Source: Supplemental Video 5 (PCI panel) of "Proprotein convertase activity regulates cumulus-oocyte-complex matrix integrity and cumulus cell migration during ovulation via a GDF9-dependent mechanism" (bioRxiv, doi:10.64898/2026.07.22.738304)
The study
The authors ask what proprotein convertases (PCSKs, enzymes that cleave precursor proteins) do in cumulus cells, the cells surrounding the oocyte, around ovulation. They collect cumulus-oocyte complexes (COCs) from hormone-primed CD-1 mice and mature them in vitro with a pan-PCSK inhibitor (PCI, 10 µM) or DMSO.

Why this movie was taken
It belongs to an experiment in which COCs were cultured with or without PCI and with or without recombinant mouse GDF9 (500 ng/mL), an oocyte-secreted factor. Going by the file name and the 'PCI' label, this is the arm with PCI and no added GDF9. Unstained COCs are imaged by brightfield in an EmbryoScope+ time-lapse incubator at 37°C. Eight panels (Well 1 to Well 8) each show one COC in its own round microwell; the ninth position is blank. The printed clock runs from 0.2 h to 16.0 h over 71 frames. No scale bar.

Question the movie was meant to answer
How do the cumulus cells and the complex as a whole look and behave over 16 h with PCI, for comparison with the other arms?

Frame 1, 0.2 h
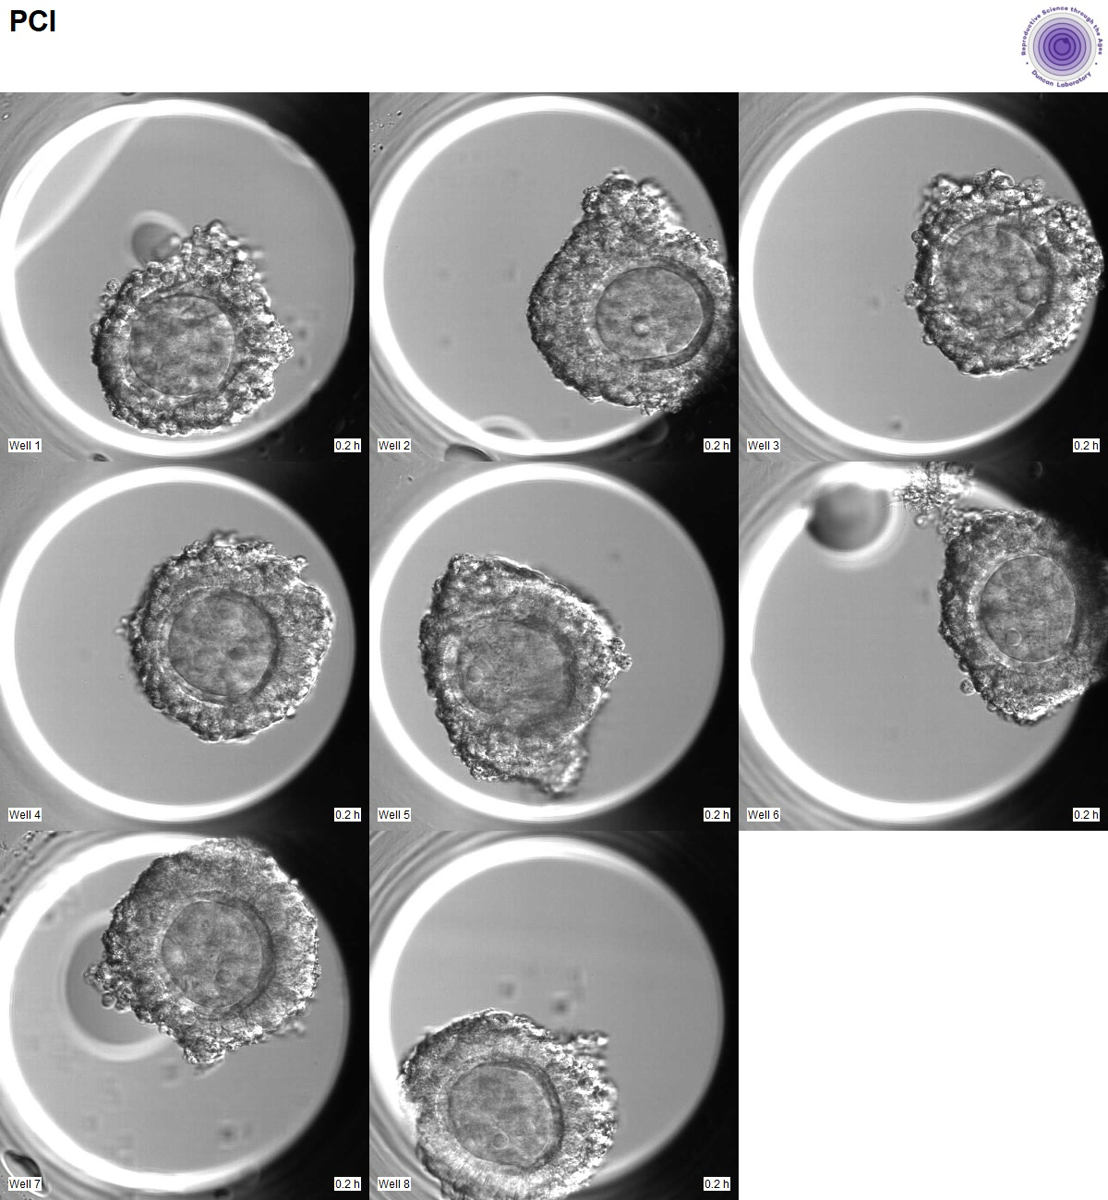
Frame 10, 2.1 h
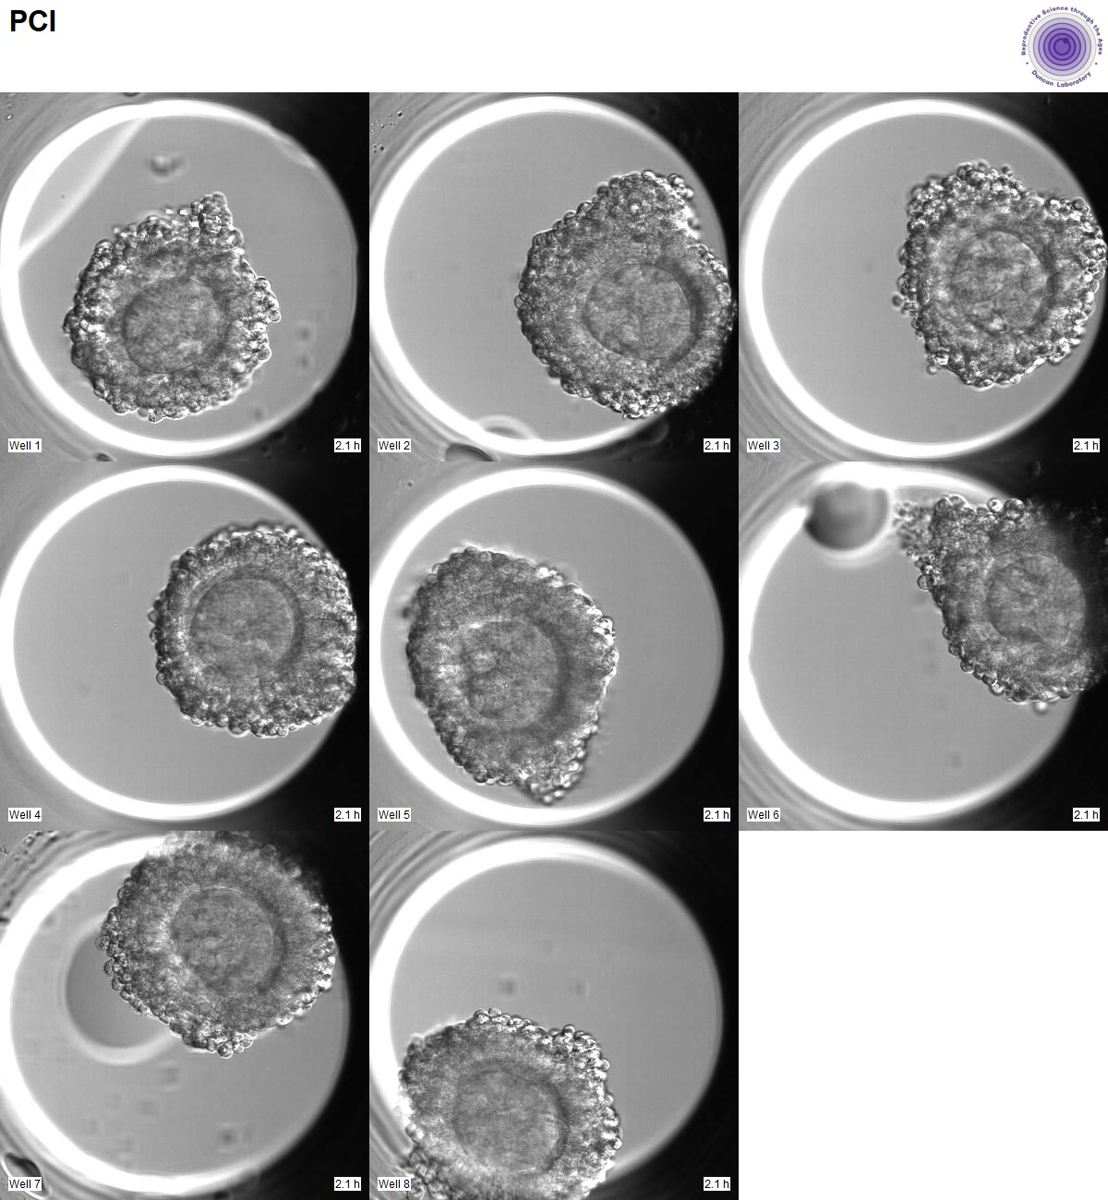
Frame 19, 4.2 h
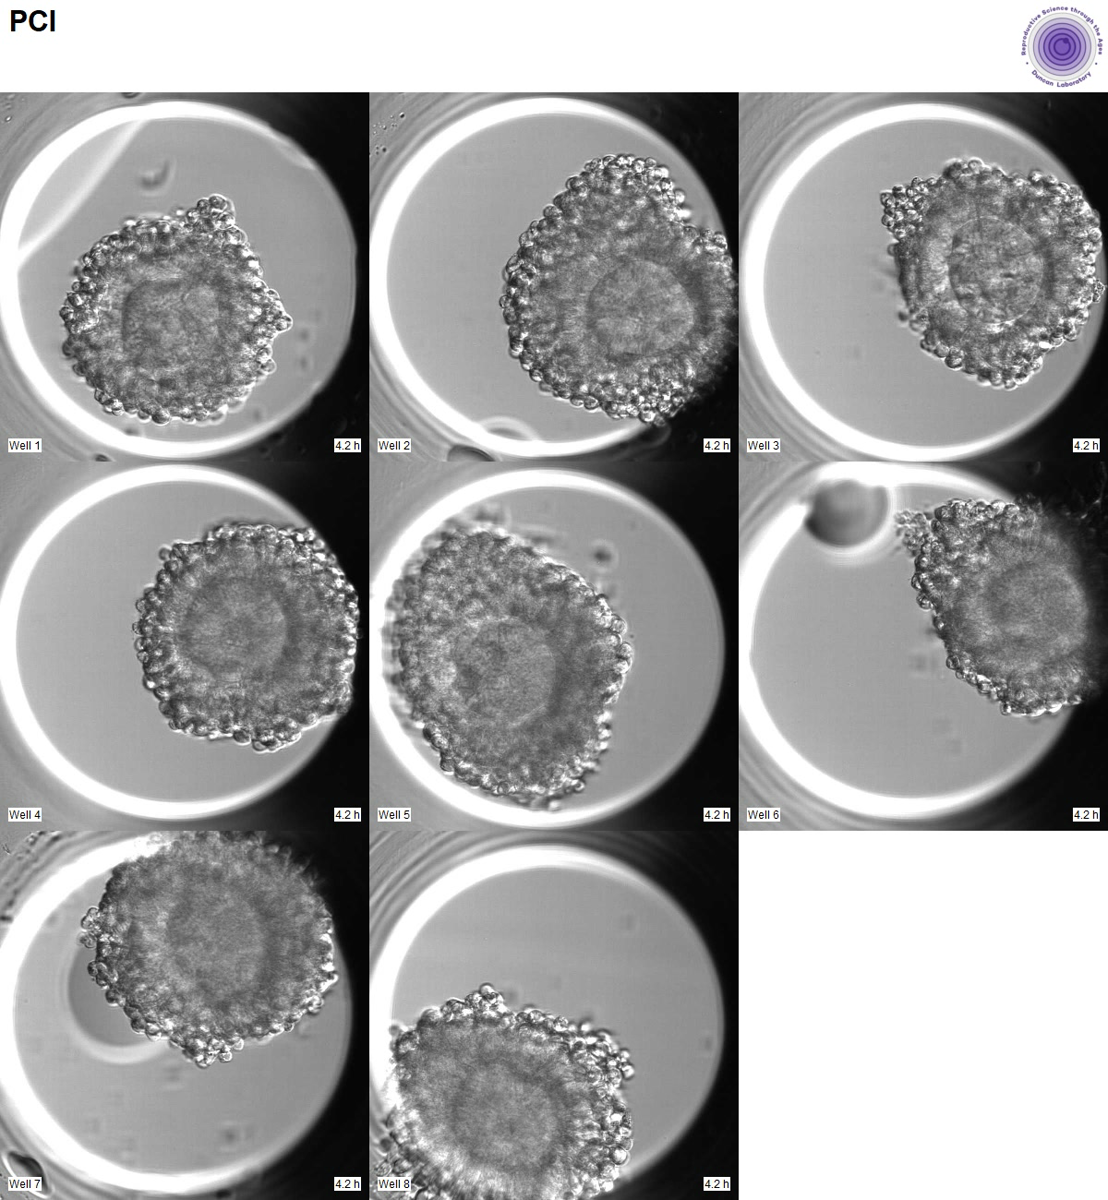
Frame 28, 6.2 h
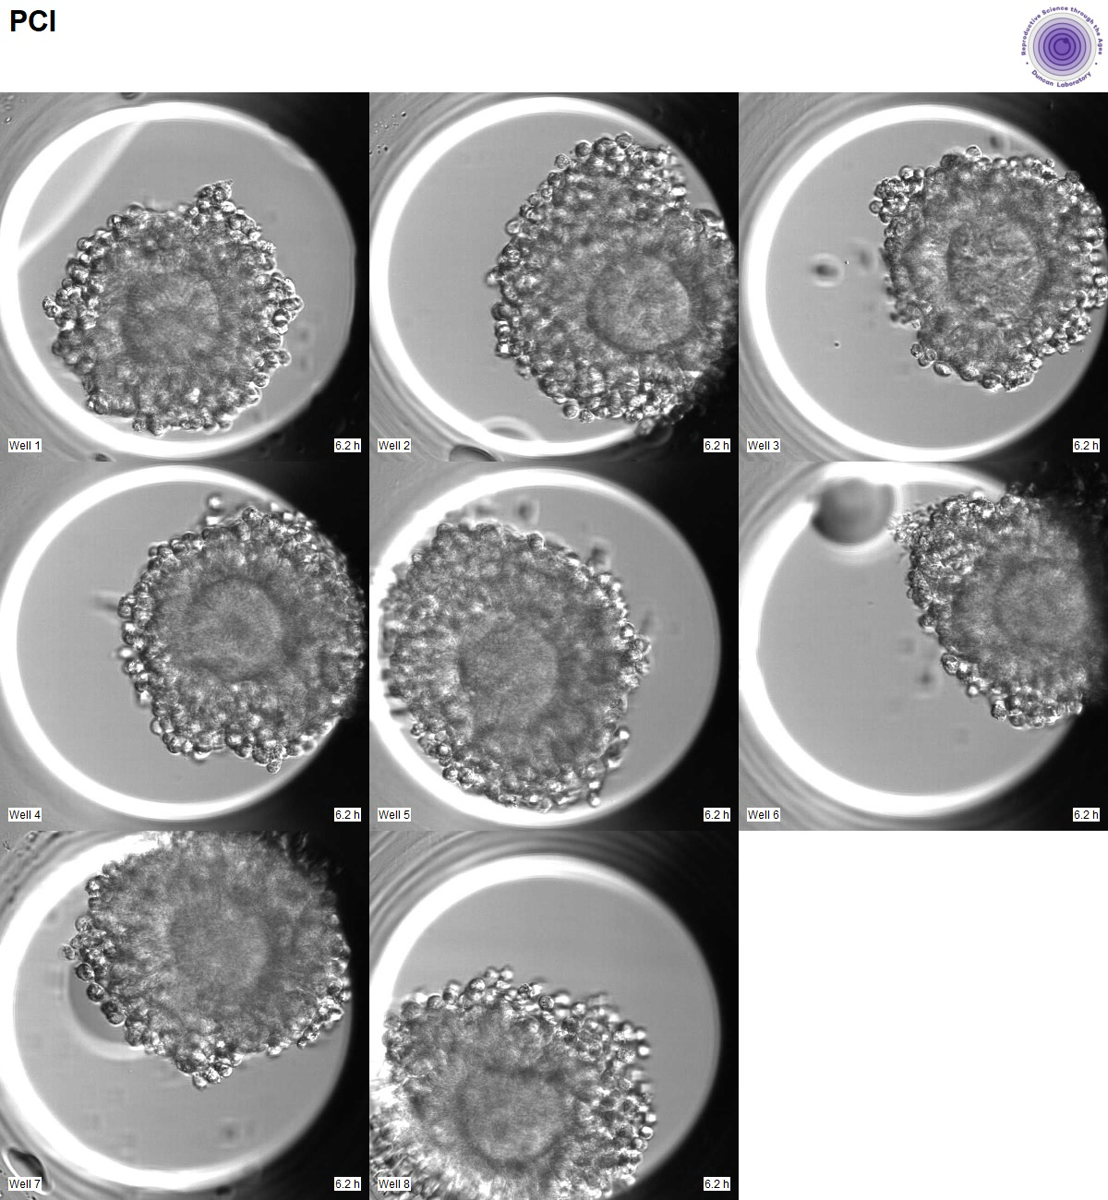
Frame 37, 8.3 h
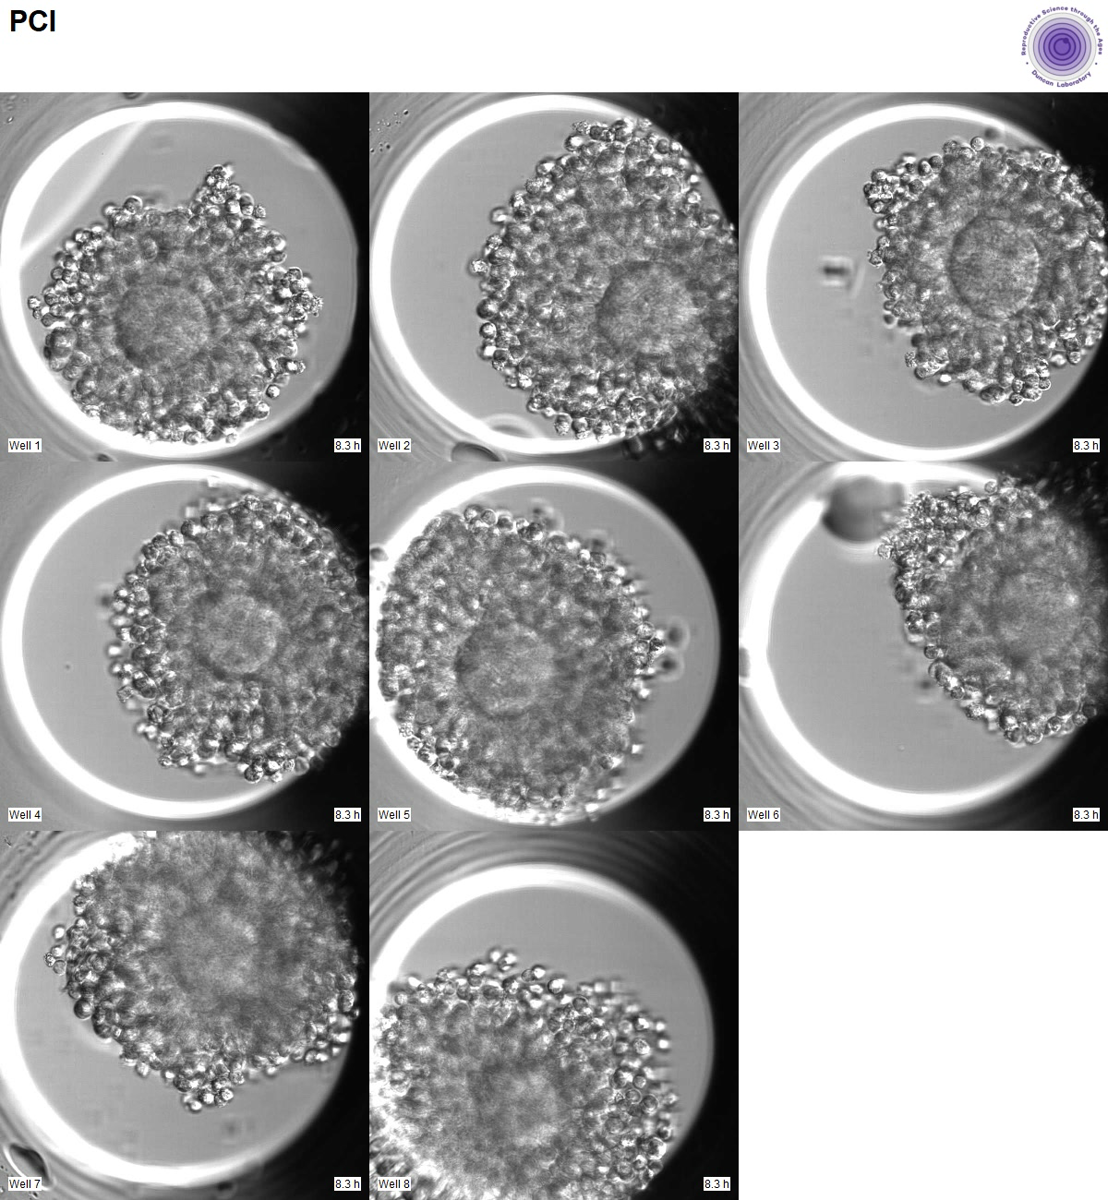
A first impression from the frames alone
The complexes that look smallest at the start collapse last. Wells 1, 3 and 4 begin with the smallest visible cumulus outlines and are the last three to spread. The larger complexes in wells 2, 5 and 7, and the partly cropped wells 6 and 8, go first. Wall contact is not the obvious trigger, because well 1 reaches the wall by about 8 h but holds until about 14.6 h. One oocyte serves more cumulus cells in a large complex, so limited active GDF9 per cell could run out sooner; a thicker mass also loads a weak matrix more. Both are guesses, and the pattern is post hoc with n=8 and two cropped complexes.

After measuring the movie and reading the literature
Starting size does not predict collapse time
In this movie three of the smaller inhibitor-treated egg-and-cumulus complexes do spread last, but the rule fails once all 8 are counted and in a second inhibitor movie of 16, so starting outline does not reliably predict when a complex falls apart.

Mouse cumulus-oocyte complexes given a pan-convertase inhibitor expand, then lose their matrix late and their cumulus cells pour across the microwell. The first reader saw the three smallest-looking complexes hold out longest and guessed at GDF9 supply per cell or mechanical load.

The test this idea needed, a second inhibitor culture, came out against it. In 16 complexes, with a wider size range, cell-motion onset leans the other way (rho +0.36 to +0.43, p 0.13-0.17), and spread time, measurable in 10, shows no relation (rho 0.02). Not every detail reverses: the two smallest complexes start moving third and first, but the third smallest starts ninth, and by spread two small complexes are among the last three. Pooled over both movies, size against motion gives +0.15 to +0.25 and against spread -0.09 to -0.19, all p above 0.25. I therefore claim no dependable relation, not an opposite rule; a weak negative one is still allowed by the interval (-0.26 to +0.75).

In the original movie the order itself is real. Free area fills at 12.4-13.5 h in wells 2, 6, 7 and 8, and at 14.0, 14.9 and 15.1 h in wells 4, 1 and 3. By motion, wells 1 and 3 remain last and well 4 ties with well 7. The size half is weaker: areas span only 20-26% of the panel, and the smallest visible outline, cropped well 6, goes early. Across 8 wells rho for motion is -0.07 to -0.31; only without the two cropped wells does it reach -0.46 to -0.77, p 0.07-0.35. The motion measure is sound: it fires in 24 of 24 PCI wells, 0 of 7 with added GDF9, 2 of 8 DMSO and 1 of 16 FII.

While testing rivals I found that off-centre complexes collapse earlier: pooled rho -0.44 to -0.58 in all six measures, p 0.0035-0.044 uncorrected, 24 wells at most. It is post hoc, correlated with size, and weaker in one variant (-0.38 and -0.41). It is a lead about position, with no mechanism tested.

The paper reports detachment from about 12 h, mean velocity, post-transfer area, cumulus cell number and migration tracks, but I saw no analysis of individual onset against size or position. The nearest related paper opened (PMC9562117) measures normal expansion with the same instrument. GDF9 per cell, cell number and load were never measured here, and outline is a poor proxy for cell number. Why complexes differ by about three hours is unknown; mixed follicle origin after pooling could suffice (inference).

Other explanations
(1) Larger size or more cells really hastens collapse (limited GDF9 per cell, or load). For: order among 6 uncropped wells; spread times lean weakly negative. Against: motion onset in 16 wells leans the other way; pooled p 0.27-0.75. Trimming, cell counts or GDF9 titration needed; cannot be run here. About 5-8%.
(2) Position in the microwell: complexes whose oocyte starts further from panel centre collapse earlier. For: pooled over both PCI movies, all six onset measures are negative, rho -0.44 to -0.58, permutation p 0.0035-0.044, n 17-24; 2x-motion onset -0.61 (p 0.10, n=8) and -0.63 (p 0.009, n=16) separately. Against: found post hoc among four predictors, six measures are not independent and p is uncorrected; ring-limited fixed-threshold version is weak (-0.38, p 0.35; -0.41, p 0.11); offset is negatively related to area (-0.48, -0.36); panel centre only approximates well centre; main well 4 is near-centre but not last, well 8 of the second movie is the most central yet starts mid-order. Cause (wall contact, slope) untested. About 25% that it is real; it can coexist with size being chance.
(3) Visibility: a larger or cropped mass leaves less free well, so spread shows sooner. Against as the full account: well 6 has the most free space yet goes early, and motion onset also puts wells 1 and 3 last. Partial contribution possible.
(4) Follicle stage or origin of pooled complexes: plausible, untestable here.

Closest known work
PMC13419792 (source preprint, opened through its DOI): the same collapse, as group averages; nothing seen on individual onset against size. PMC9562117 (opened, searched passages): the same EmbryoScope method in untreated mouse COCs, measuring expansion rate and velocity until the layer passes the well limits; no collapse and no size-timing analysis in the passages read. PMC10652338 (not opened): age-related loss of COC matrix integrity. PMC4661386 (not opened): TSG-6-mediated cross-linking stabilises the matrix. Searches found no paper on complex size against matrix collapse, a limited search. What is left as new: nothing on size; only the unconfirmed position lead.

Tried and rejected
Whole-panel frame correlation: dominated by early jitter, replaced by block-wise registered decorrelation. In-well textured fraction as starting size: contaminated by ring and bubbles, so polygons were used. Well order: no significant relation in either movie (-0.54 to 0.24). Horizontal position: -0.58 (p 0.02) in the second movie, 0.07 here. Size after expansion (filled fraction at 10 h): 0.46-0.55 with three of four motion onsets in the second movie (p 0.04-0.08), but -0.05 to 0.27 here. End-point cell counts not attempted because of multilayers and focus.

